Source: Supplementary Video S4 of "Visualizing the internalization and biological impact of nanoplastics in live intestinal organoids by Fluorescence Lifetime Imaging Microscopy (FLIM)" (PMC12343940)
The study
The authors grow small intestinal organoids from pig and mouse stem cells, expose them to fluorescent model nanoplastics, and use live microscopy to follow the particles and test for effects on the cells, including on their mitochondria.

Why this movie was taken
It is the untreated control for a 3-day exposure to the nanoplastic NP D. It shows a live pig jejunum organoid, cultured without nanoplastic, in basal-out form (the basal side of the epithelium faces outward). Green: WGA-Alexa Fluor 488, a lectin that binds sugars on cell membranes and mucus. Yellow: TMRM, a dye that reports mitochondrial membrane potential and stays in the medium during imaging. Single-panel, single-plane confocal fluorescence intensity, one frame every 2.59 s for about 2 min; the clock is printed in seconds. Stated field 75.84 µm across; printed scale bar 10 µm.

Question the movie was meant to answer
How are the two dyes distributed in an organoid not exposed to nanoplastic, and what do the labelled structures do over two minutes?

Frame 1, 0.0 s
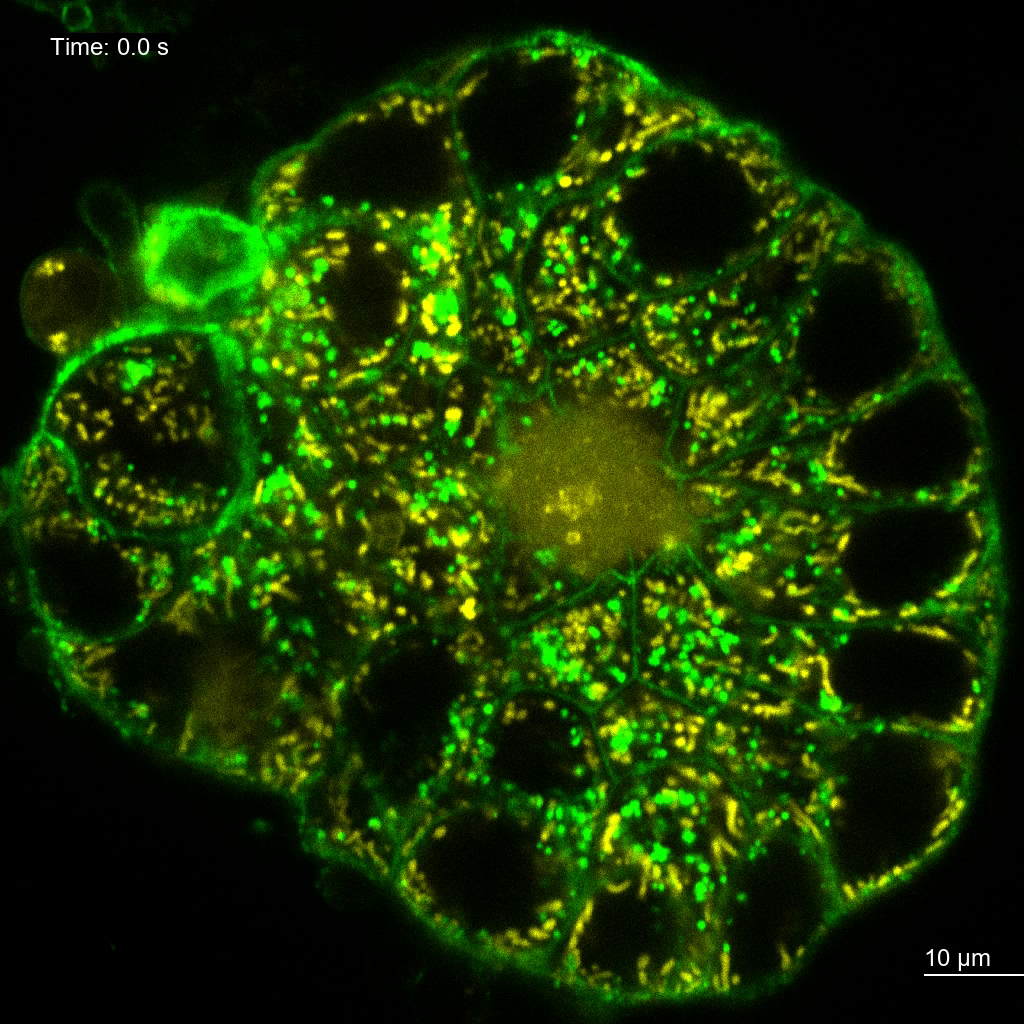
This pig jejunal organoid is a closed, single-layered epithelium whose basal surfaces face the medium and whose apical surfaces enclose a small lumen. Its enterocyte-like cells are polarized: unstained nuclei sit near the outer, basal edge, while the cytoplasm narrowing toward the lumen is packed with organelles. TMRM, a permeant cation, is drawn into mitochondria by their negative membrane potential, so the many bright rods and short threads around nuclei and along the cell axis show that most cells are energized. As the untreated control, this organoid sets the baseline for dye distribution and organelle movement against which nanoplastic effects can be judged.

WGA outlines the basal surface and lateral borders, and also marks numerous cytoplasmic puncta, probably endosomes and lysosomes carrying internalized lectin-bound glycoproteins, although secretory vesicles are possible. The lumen gives a diffuse signal in the TMRM channel but little WGA signal. Perhaps the cells export TMRM apically, as efflux pumps do with related dyes, while the epithelial barrier excludes the lectin; autofluorescent luminal debris is an alternative.

A few cells already depart from this pattern. At the outer margin, one small, heavily WGA-labelled cell keeps only a few blurred TMRM-bright clumps, so it is probably damaged or dying; a small rounded body beside it, perhaps a shed cell, has two such clumps in a faint haze. The larger rounded neighbour still holds polarized mitochondria. The epithelial cell touching the WGA-loaded one shows slight TMRM haze in its cytoplasm and nucleus, and another basal cell holds a soft-edged TMRM patch, possibly out-of-focus material.

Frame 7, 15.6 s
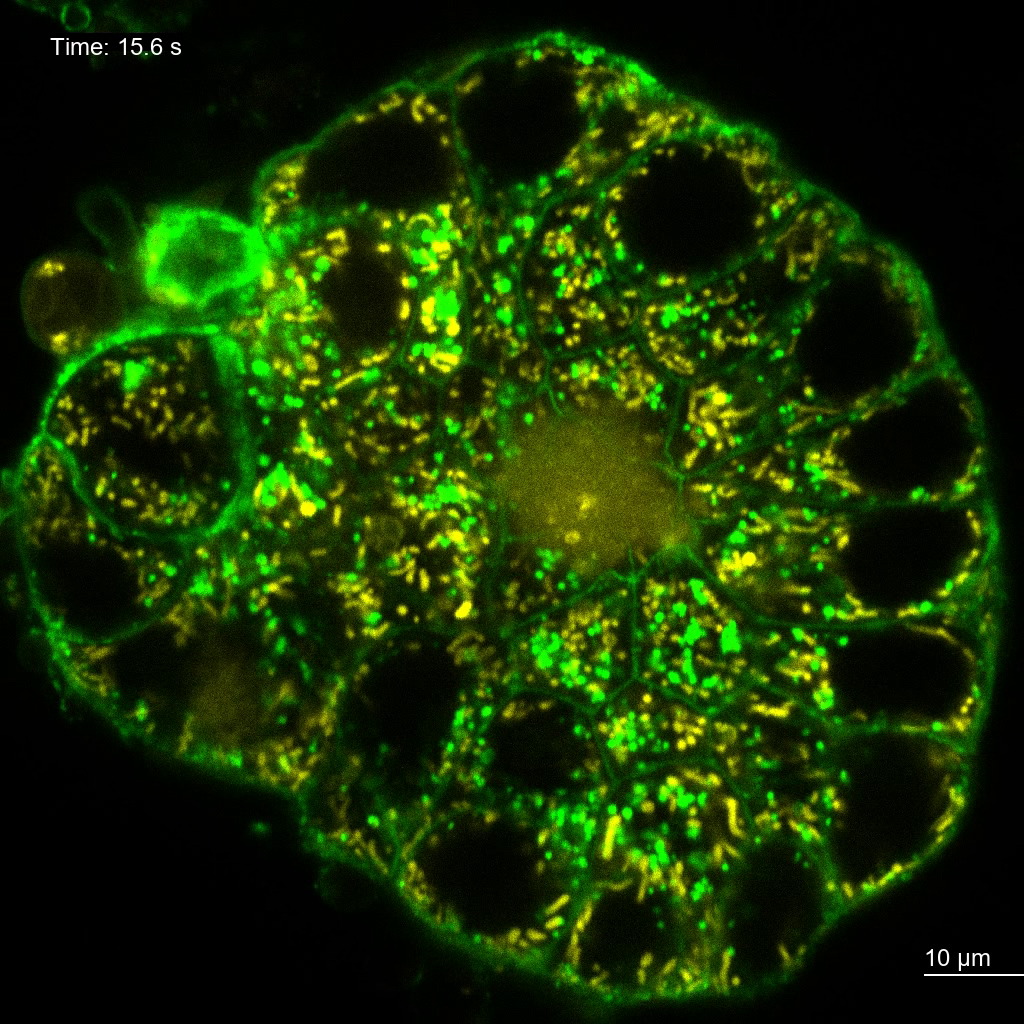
The enterocyte-like cells keep their architecture while reshuffling their organelles: lateral borders, nuclei and the basal outline hold position, yet many mitochondria and WGA-positive vesicles change place and orientation within 15 s. Because the cells themselves do not shift, this is movement inside the cytoplasm. Kinesin and dynein carrying organelles along microtubules probably contribute, together with random jostling in an ATP-stirred cytoplasm. In the two cells bordering the lumen on one side, puncta regroup without a shared direction, which argues against bulk flow. Mobility is uneven: a large WGA body flanked by mitochondria beside one nucleus stays nearly fixed while smaller neighbours rearrange, perhaps because it is crowded or tethered.

Mitochondria retain TMRM, so their membrane potential shows no obvious collapse. Rods that appear or vanish may simply cross the focal plane, so fusion or fission cannot be inferred. In the lumen, bright specks shift and regroup within a steady diffuse signal, suggesting loose particulate debris in addition to dissolved dye. The heavily WGA-labelled outer cell is unchanged.

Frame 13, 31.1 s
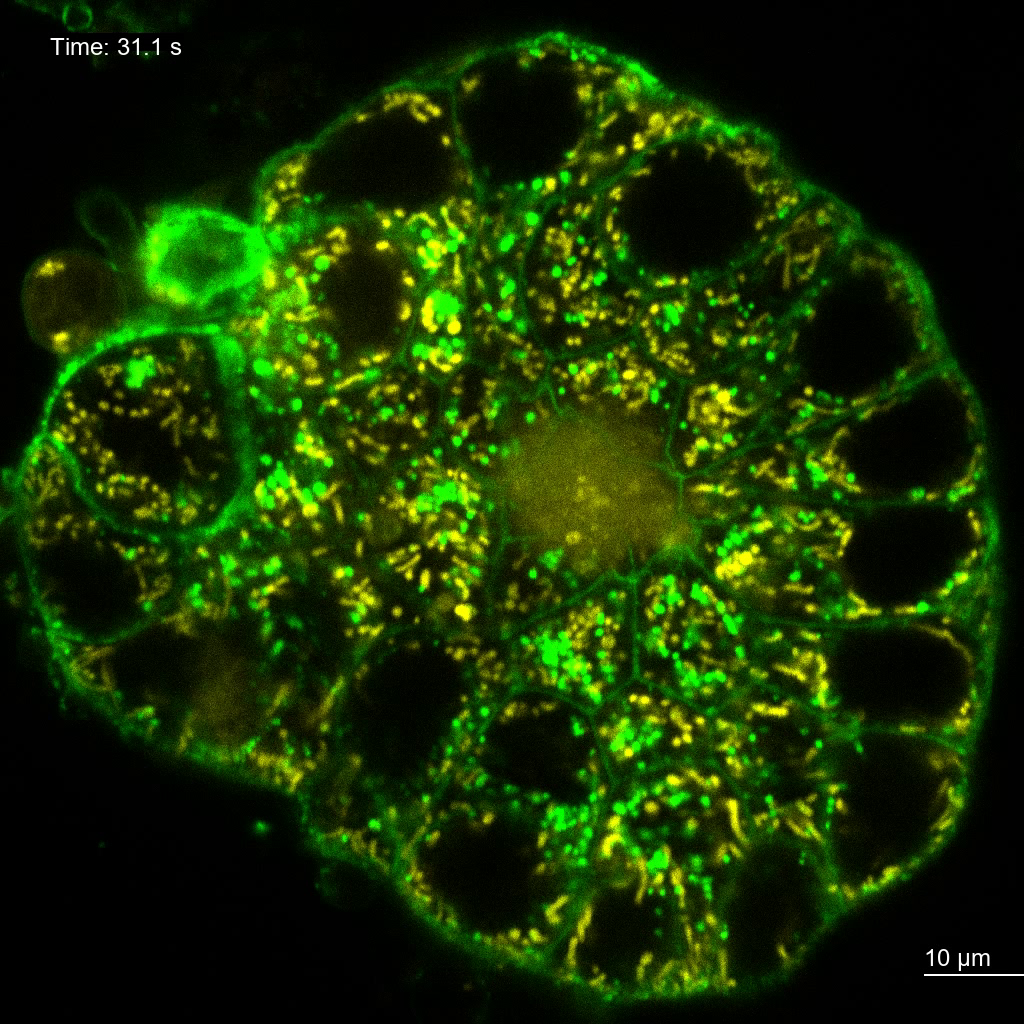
The epithelial cells keep remixing their organelles inside a fixed framework, and neighbouring cells do so differently. Of the two cells beside the lumen, one keeps its WGA vesicles gathered along one lateral side, with TMRM-loaded mitochondria filling much of the rest. The other loses its compact lateral cluster as its vesicles spread, many toward the cell borders. Each cell therefore seems to position its organelles independently, probably through its own balance of motors, tethers and crowding.

Some associations last. Beside one nucleus, a mitochondrial rod keeps a WGA punctum near its tip, and the large WGA body keeps its flanking mitochondria while vesicles just above it rearrange. Lysosome–mitochondrion contacts are known from other cells, but here simple confinement could look the same. The large rounded cell also shifts its mitochondria around a nearly stationary WGA cluster, so its cytoplasm is still mobile. In the lumen, the brightest specks give way to scattered fainter ones, consistent with loose debris drifting through the focal plane.

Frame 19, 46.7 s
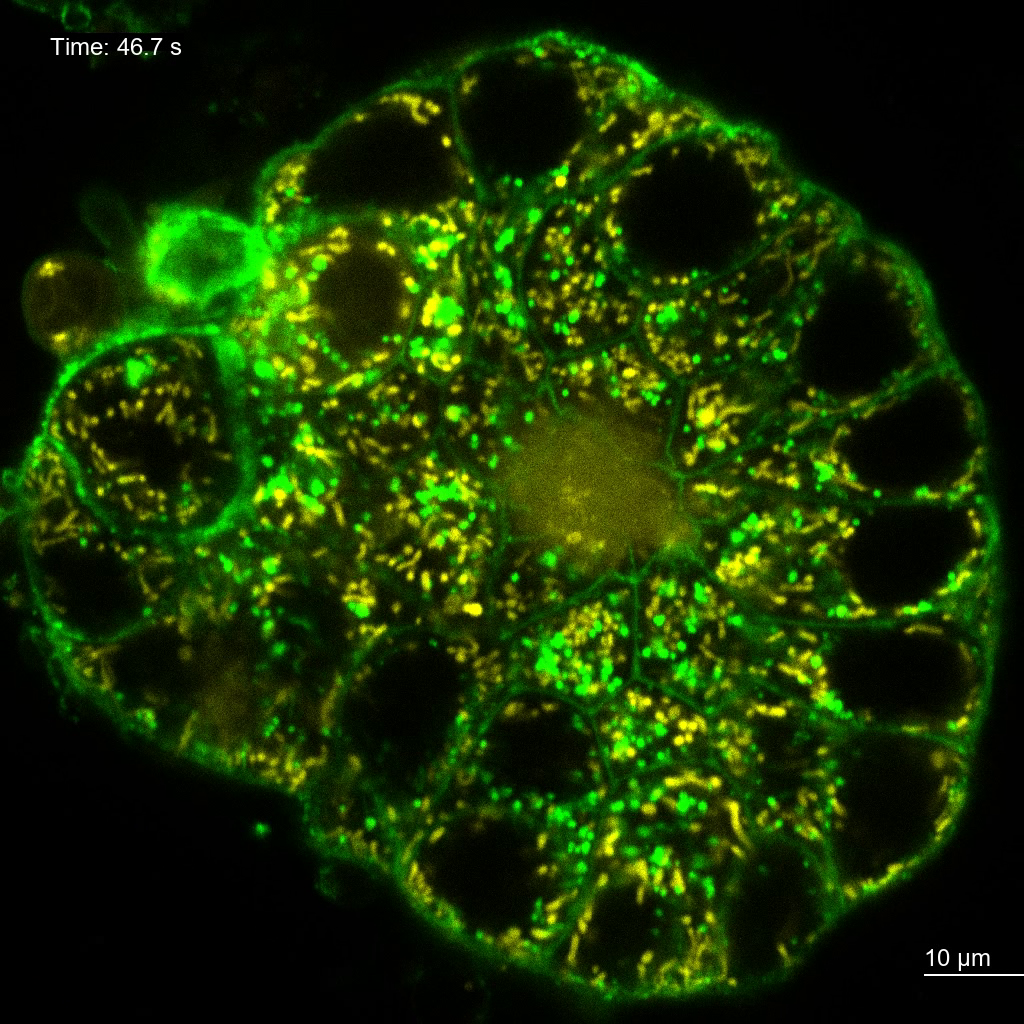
The epithelium moves its organelles at very different rates from cell to cell. The large rounded cell remixes its mitochondria almost completely within 15 s, and WGA vesicles in the apical cytoplasm beside the lumen also move freely. A short arc of TMRM-loaded mitochondria squeezed between nucleus and basal membrane, in the cell at the organoid's edge beside the heavily WGA-labelled body, moves much less, as crowding would predict. However, the cell just beneath it is equally still throughout its broader cytoplasm, so crowding is not the whole explanation; tethering or weak transport may contribute. Of the two neighbours beside the lumen, the one that had kept its WGA vesicles gathered on one side begins to loosen the cluster slightly.

That still cell is also starting to redistribute TMRM. Diffuse signal across its nucleus rises by about half in this interval, and the haze around its mitochondria by about a quarter, while the mitochondria stay as bright as before. Other nuclei stay dark and unchanged, so a focal shift is unlikely to explain it even though this nuclear profile looks somewhat rounder. The cell could be loading more dye, through a more negative plasma membrane or weaker dye export, or its mitochondria could be beginning to leak.

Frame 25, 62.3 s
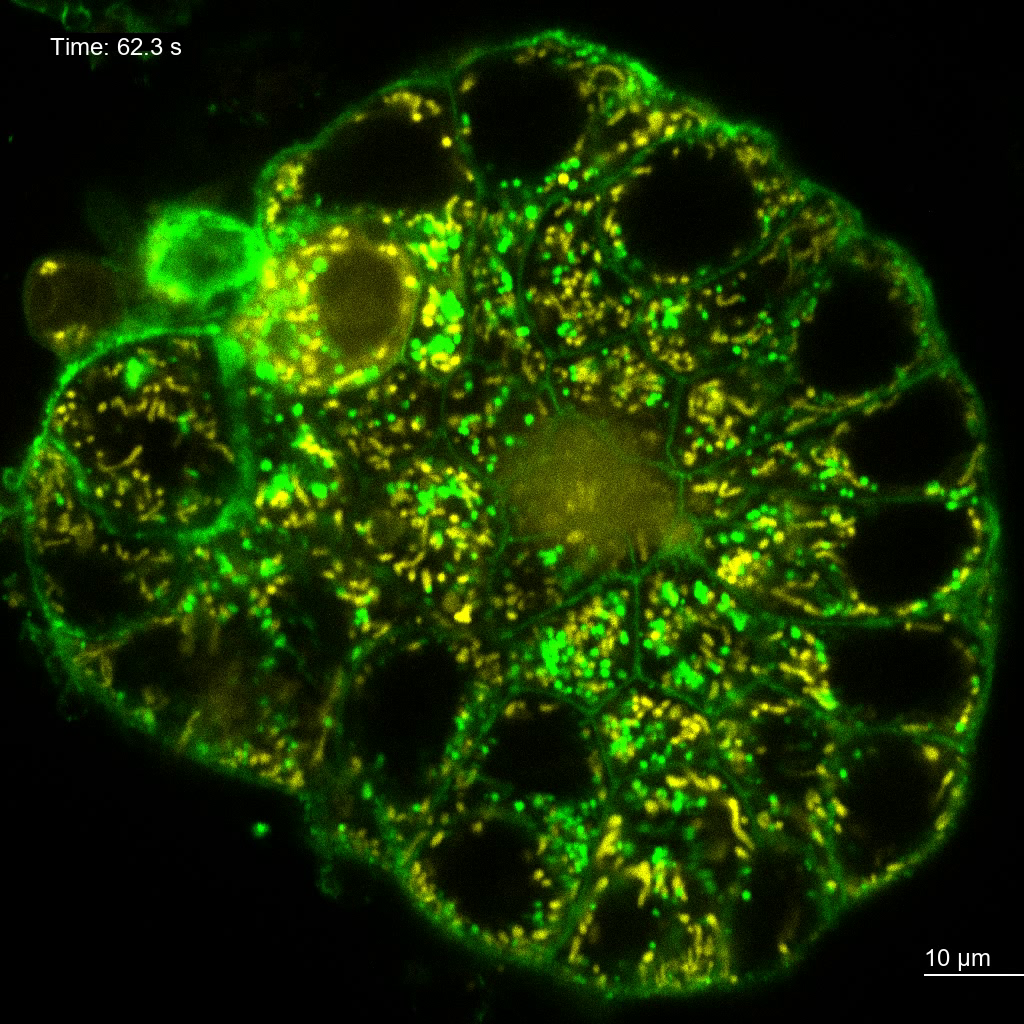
One epithelial cell, the hazy one next to the heavily WGA-labelled body, is losing the contrast in TMRM between its mitochondria and its cytosol, so its mitochondria are probably partly depolarizing. Nuclear TMRM doubles in this interval and the cytoplasmic haze rises by more than half, most steeply in the second half. The mitochondria do not dim: rods and thicker, rounder bodies remain bright around the nucleus, but they stand out about 2.2-fold over their surroundings instead of 3.5-fold. The signal stops at the cell's border: sampled neighbouring nuclei stay dark and neighbouring mitochondria sharp, so a focal or illumination change is unlikely.

A weaker mitochondrial potential lets TMRM escape into the cytosol, and in cultured neurons an uncoupler moves the dye this way while total cell fluorescence rises through unquenching (PMC3587568). Yet the same work found spontaneous TMRM rises that an uncoupler did not prevent and that came at least partly from outside mitochondria. Because no mitochondrion visibly empties here, such release, extra uptake across a hyperpolarized plasma membrane or failing export remain open. With no nanoplastic present, light stress or spontaneous cell decline could be the trigger. Elsewhere, organelles keep reshuffling as before.

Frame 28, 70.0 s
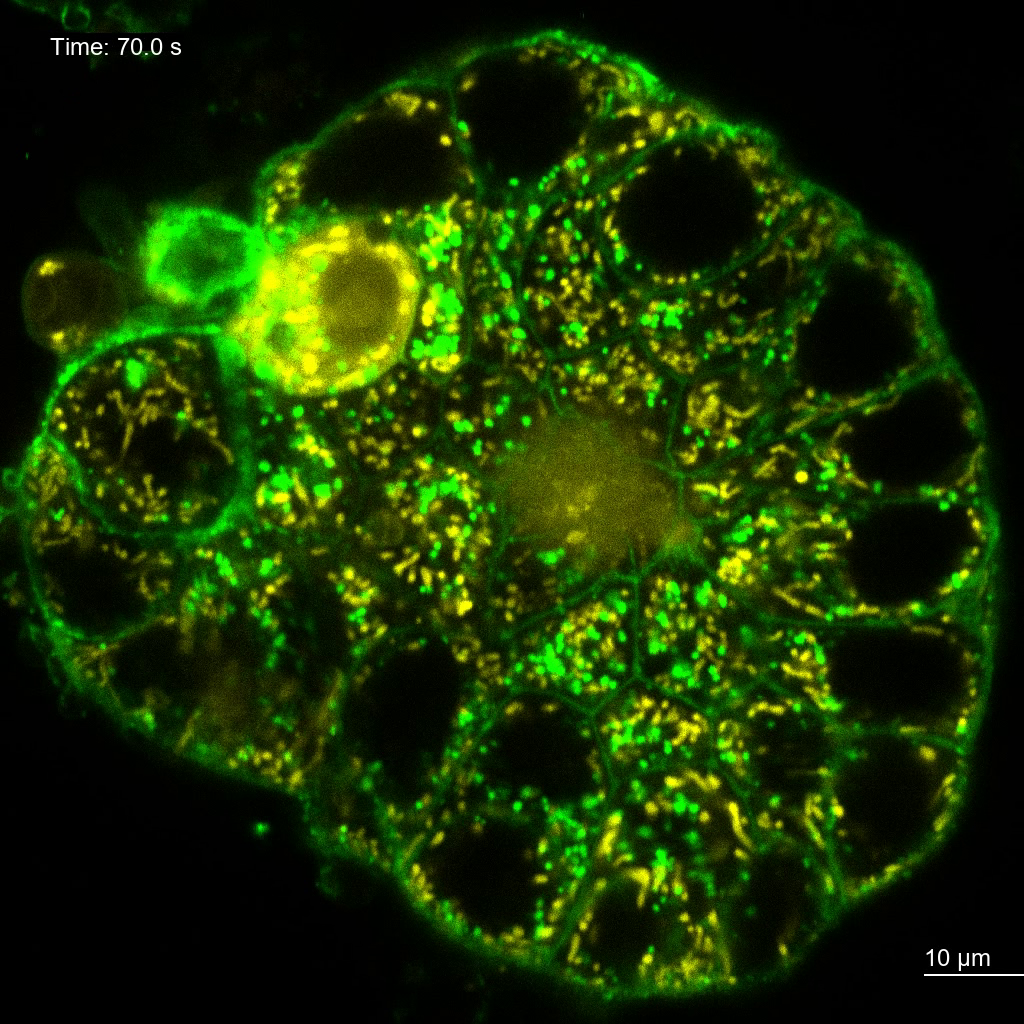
The cell next to the heavily WGA-labelled body is losing control of its TMRM distribution quickly. Within 8 s its mean signal rises about 1.5-fold and its nuclear signal about 1.8-fold, so the nucleus gains proportionally more although it remains dimmer. Dye free in the cytosol passes nuclear pores, so the nucleus is a clean read-out of it, while the cytoplasm adds dye bound to membranes and in unresolved mitochondria. The mitochondria themselves still brighten, but their contrast over the surrounding haze falls further, to about 1.7-fold. This fits partial mitochondrial depolarization with dequenching, while extra dye entering or failing to leave the cell could account for the gain in total signal.

The plasma membrane still seems to confine the dye, because the haze ends sharply at the border and the cell neither swells nor blebs visibly. A round, TMRM-poor compartment about 2.3 µm across is now clear beside the nucleus, probably a vacuole or large endosome revealed as the cytosol around it fills. Many organelles in the cell hold position while mitochondria in the large rounded neighbour rearrange, but they were just as still before the brightening, so the stillness need not mean failing ATP supply. Sampled neighbouring nuclei stay dark and mitochondria distinct, so the change remains confined to one cell.

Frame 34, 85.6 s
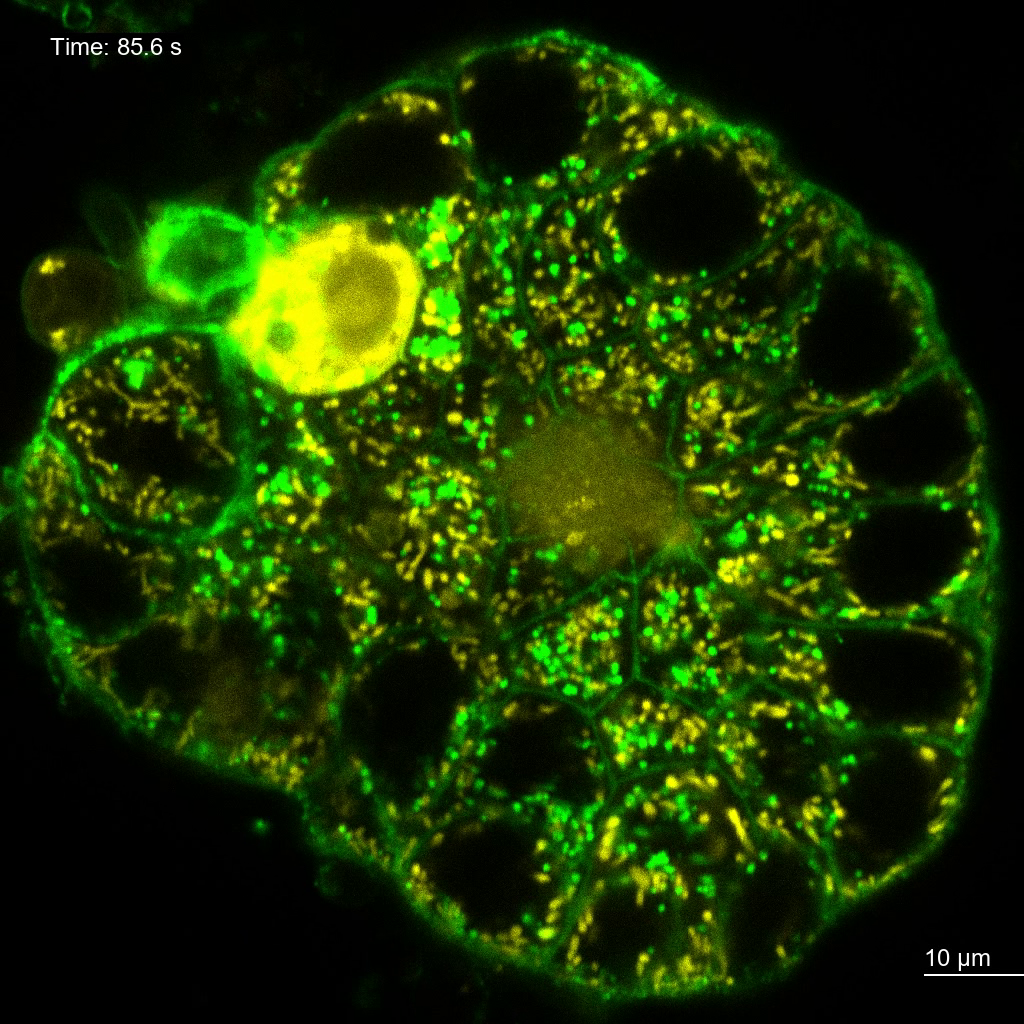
The affected cell can no longer be seen keeping TMRM concentrated in its mitochondria: over 15 s its cytoplasm fills with signal until the rounded spots merge into an almost uniform glow, most of the gain coming in the first 8 s before the rise slows. Further depolarization and dequenching would produce this. However, nearly all the former mitochondrial spots now reach the display ceiling, so mitochondria still holding some potential could be hidden.

The nucleus brightens about 1.6-fold in the same interval and keeps a sharp edge. Its signal lies well below the ceiling, so its own slowing toward 86 s suggests that the rise really is levelling off. In neurons TMRM waves pass readily into the nucleus (PMC3587568), so the nuclear gain here fits a growing pool of free dye, and the remaining cytoplasmic excess is probably bound to membranes or still inside mitochondria. The round compartment beside the nucleus stays TMRM-poor and keeps its size, consistent with a vacuole or large endosome that excludes the dye.

The cell keeps its outline and its dye, without visible swelling or blebbing, so gross plasma membrane rupture is unlikely. In the narrow adjoining cell some mitochondria look rounder, perhaps merely reoriented, while the large rounded neighbour retains mobile, threadlike ones. The change therefore still appears confined to a single cell.

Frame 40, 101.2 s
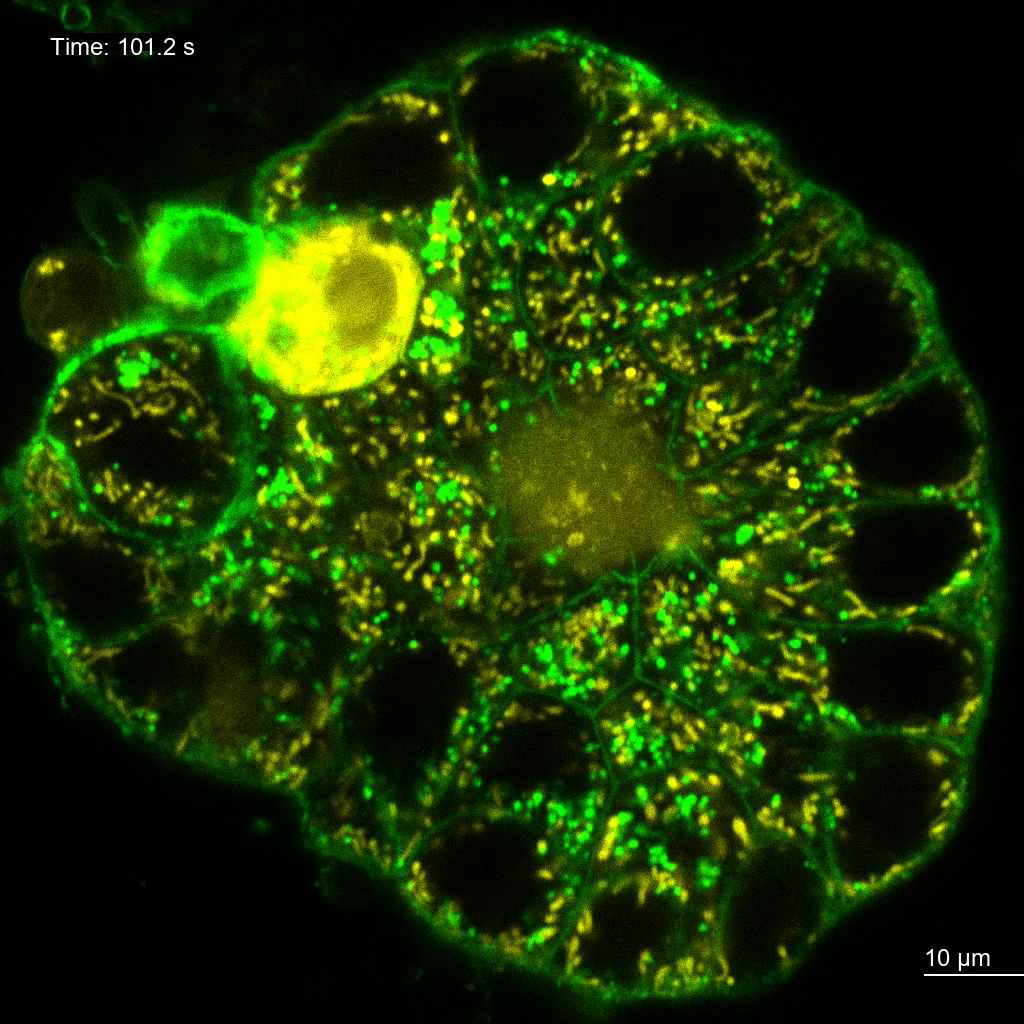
The affected cell has settled into a diffuse-TMRM state and neither recovers nor ruptures over these 15 s. No mitochondria regain a distinct outline, its border stays sharp, and its nucleus holds a steady signal, still dimmer than the cytoplasm. Because the nuclear signal is below the display ceiling, this plateau is real: dye release or entry and dye loss are now in balance. Small WGA-tinted patches and the TMRM-poor compartment persist in place within the glow, so the cell's internal layout is nearly frozen, although a saturated cytoplasm also hides fine movement. The membrane still retains the dye, and nearby cells still keep dark nuclei and threadlike, moving mitochondria, so the change has not visibly spread.

Healthy enterocyte-like cells continue sorting their organelles. In one of the two cells beside the lumen, mitochondria gather centrally while WGA vesicles collect toward one side, so such groupings can re-form as well as loosen, probably through transport and crowding. The lumen's profile widens by only a few per cent and bright specks regroup inside it. Slight focal drift or a small change in lumen shape could explain the widening; the specks again fit loose luminal debris.

